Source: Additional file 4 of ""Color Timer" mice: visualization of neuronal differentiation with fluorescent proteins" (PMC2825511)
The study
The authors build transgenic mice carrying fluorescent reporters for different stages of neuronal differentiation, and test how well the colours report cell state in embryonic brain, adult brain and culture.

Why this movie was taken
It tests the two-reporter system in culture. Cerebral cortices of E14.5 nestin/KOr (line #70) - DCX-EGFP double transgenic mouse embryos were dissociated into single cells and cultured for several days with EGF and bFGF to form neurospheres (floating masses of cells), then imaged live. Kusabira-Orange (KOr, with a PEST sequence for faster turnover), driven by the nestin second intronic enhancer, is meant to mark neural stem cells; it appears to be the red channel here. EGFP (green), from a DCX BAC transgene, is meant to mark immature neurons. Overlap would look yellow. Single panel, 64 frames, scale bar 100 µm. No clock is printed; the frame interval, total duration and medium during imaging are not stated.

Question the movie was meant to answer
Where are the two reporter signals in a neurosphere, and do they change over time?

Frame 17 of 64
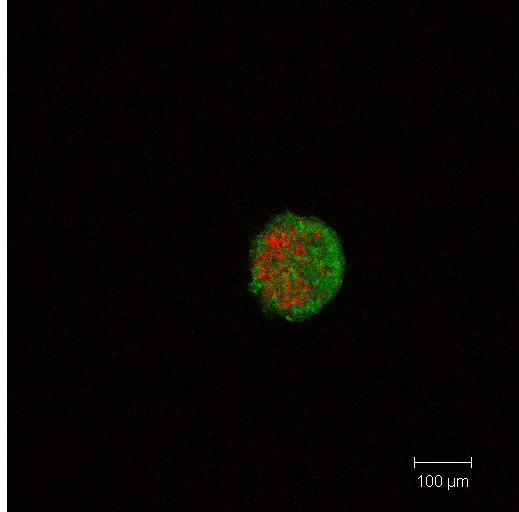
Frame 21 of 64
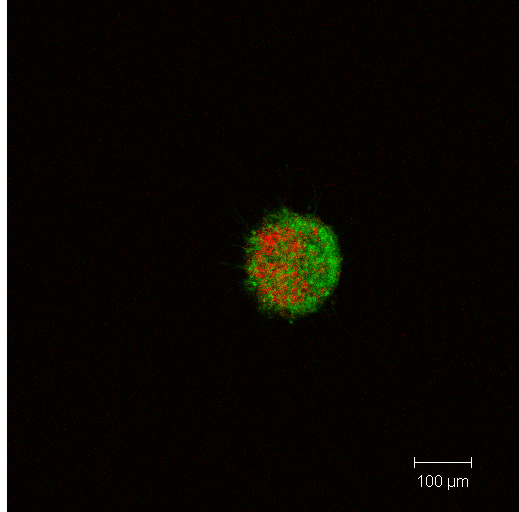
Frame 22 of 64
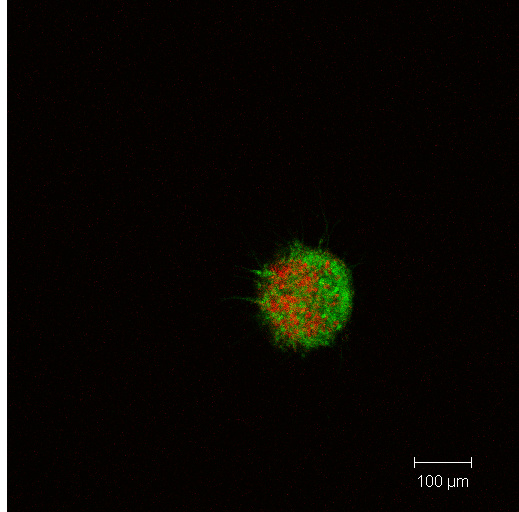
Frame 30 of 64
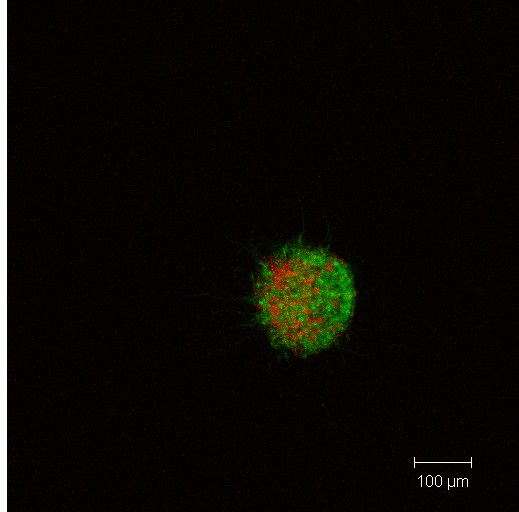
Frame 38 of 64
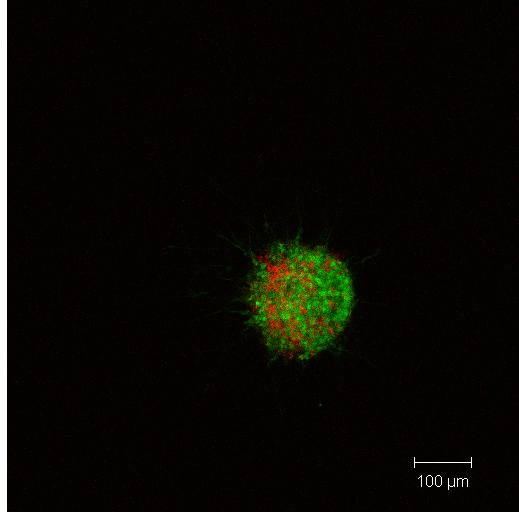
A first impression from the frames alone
Neurites emerge first and most densely from the progenitor-rich side, not from the side with most young neurons. Seen: the DCX-EGFP cap opposite the KOr cluster has the most EGFP from frame 1, yet it stays smooth until about frame 32 and compact to the end. The first long processes (frames 11-15), the densest spray (frames 37-49) and the loose fringe (frames 54-64) all form at the KOr-rich side or the top, where the EGFP layer is thinnest. Neuron number alone therefore does not predict outgrowth. Inference: progenitors may supply matrix or permissive cues, cap neurons may hold each other by strong neuron-neuron adhesion, or the sphere may touch the dish on one side only. The last is the simplest alternative.

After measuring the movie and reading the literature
Neurites reach farther away from the neuron-rich cap
In the one filmed ball of neural cells, nerve fibres appeared earlier and covered more area on two sides than beside the thickest patch of young neurons in all 54 later frames, but those sides may simply differ in focus or surface contact, so a role for stem cells is untested.

What would decide this claim is missing: no z-stack, no second sphere, no view of the dish and no matrix or adhesion stain. Everything below is one neurosphere in one shown plane.

The sphere starts lopsided. Its right rim has more DCX-EGFP (92 against 72) and less nestin-KOr (15 against 44) than the left. From frame 11 on, process area is larger on the left than beside the right-hand cap in 54 of 54 frames, and larger on top than beside the cap in 54 of 54. Processes drawn in artificially were recovered equally on all sides, so glare does not explain this. So the side with most young-neuron signal does lag.

The broader claim does not hold. The KOr-rich left beats the top in only 24 of 54 frames, the bottom beats the cap in only 27 of 54, and a KOr-poor sector at lower right is as strong as the left. The cap's flanks bear processes by frames 13-22, well before frame 32. Close to the surface, process numbers even out by frames 42-58; only reach remains unequal (1 on the right against 8 on the left at about 105 um, frame 58).

Focus matters. Between frames 16 and 17 left process area falls fourfold while the cap edge moves out and the left edge stays; the reverse happens at frames 10-11, where long left processes first show. Small stubs were already there. The cap therefore probably curves away from the plane where processes lie. With the left fringe loosening to 37 px and the cap staying sharp, uneven geometry or contact is my best guess, at about 50%. Contact is inferred, and the paper gives no substrate.

A cell-mix effect is not excluded. After removing the left-right axis, initial KOr still tracks outgrowth in frames 54-64 (rho 0.61, 1 of 24 rotations), but not clearly when processes emerge (0.27, 10 of 24), and current KOr does not. Sixteen tests were made, and KOr and EGFP are inverse here, so a progenitor cue and cap cohesion cannot be told apart.

The source reports only colour layout, and none of its figures shows a sphere. Movies 2 and 3 are tissue and cannot repeat it. One-sided neurite halos are known from ganglion explants, cause unknown (PMC6728047), and surface affects neurosphere outgrowth (PMC8340405). What is left is one new, confounded example.

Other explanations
1. Single-plane sampling alone, about 15%. For: focus effects. Against: the gap is in 54 of 54 frames and frame 17 still has left 0.027 against right 0.008; drawn lines are detected equally.
2. Progenitor or glial permissive cue, about 15%. For: initial KOr direction 156 deg, outgrowth 122-150 deg; sector onset against initial KOr rho -0.58 (neighbouring sectors are not independent and a few onsets in frames 4-10 rest on weak signal); residual rho 0.42 (frames 37-49, 2 of 24) and 0.61 (54-64, 1 of 24). Against: with the axis removed, the early frames, when processes first emerge, show no clear link (11-21: 0.27, 10 of 24; 22-36: 0.36, 7 of 24); current KOr has none or a negative one late (-0.02 at 37-49, -0.29 at 54-64); 16 such tests were made, uncorrected; top equals left. Cue untested.
3. Cohesion among cap neurons, about 13%. For: sharp cap edge; initial EGFP residual -0.43 and -0.48 late (1 of 24 each). Against: early residuals weak (-0.21, -0.12); near-surface counts equalise. Adhesion untested. KOr and EGFP are inverse here, so rivals 2 and 3 cannot be separated.
4. Spontaneous or neighbour-related asymmetry, about 7%. For: ganglion explants do this (PMC6728047). Against: no neighbour in view; untested.

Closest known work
Nearest, PMC6728047 (opened as keyword passages): chick ganglion explants grow longer neurites on one side without an imposed cue; re-aggregated clusters show co-orientation; mechanism unknown. Same: one-sided outgrowth from a neural cell mass. Different: peripheral ganglia, many explants, adhesive dishes, no progenitor/neuron reporters. 
PMC8340405 (opened as keyword passages): neurosphere spreading and neurite length depend on surface chemistry; migrating glia form a bed for neurons. Different: no link to side or reporter polarity. 
PMC2825511 (source, opened): colour layout only. 
Left as new: only that, in one mouse cortical sphere, the side with less outgrowth is the one with most DCX-EGFP. Other hits were seen as titles and abstracts only.

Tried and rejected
Cap glare hiding processes: rejected by drawn-line test. Repeated or spliced frames: no near-zero frame difference, one field jump. Saturation: at most 0.2% of red pixels in the frames printed. Bleaching: mean EGFP is roughly stable to about frame 50, then falls to 57.5 at frame 64; it should not favour a side. Plain sector p values: set aside because neighbouring sectors are correlated; rotations used, which have only 24 steps. Frames 1-6 correlation: not relied on, as left area is only 0.014. Left exceeding right in 9 of 10 frames before frame 11: not relied on for the same reason.

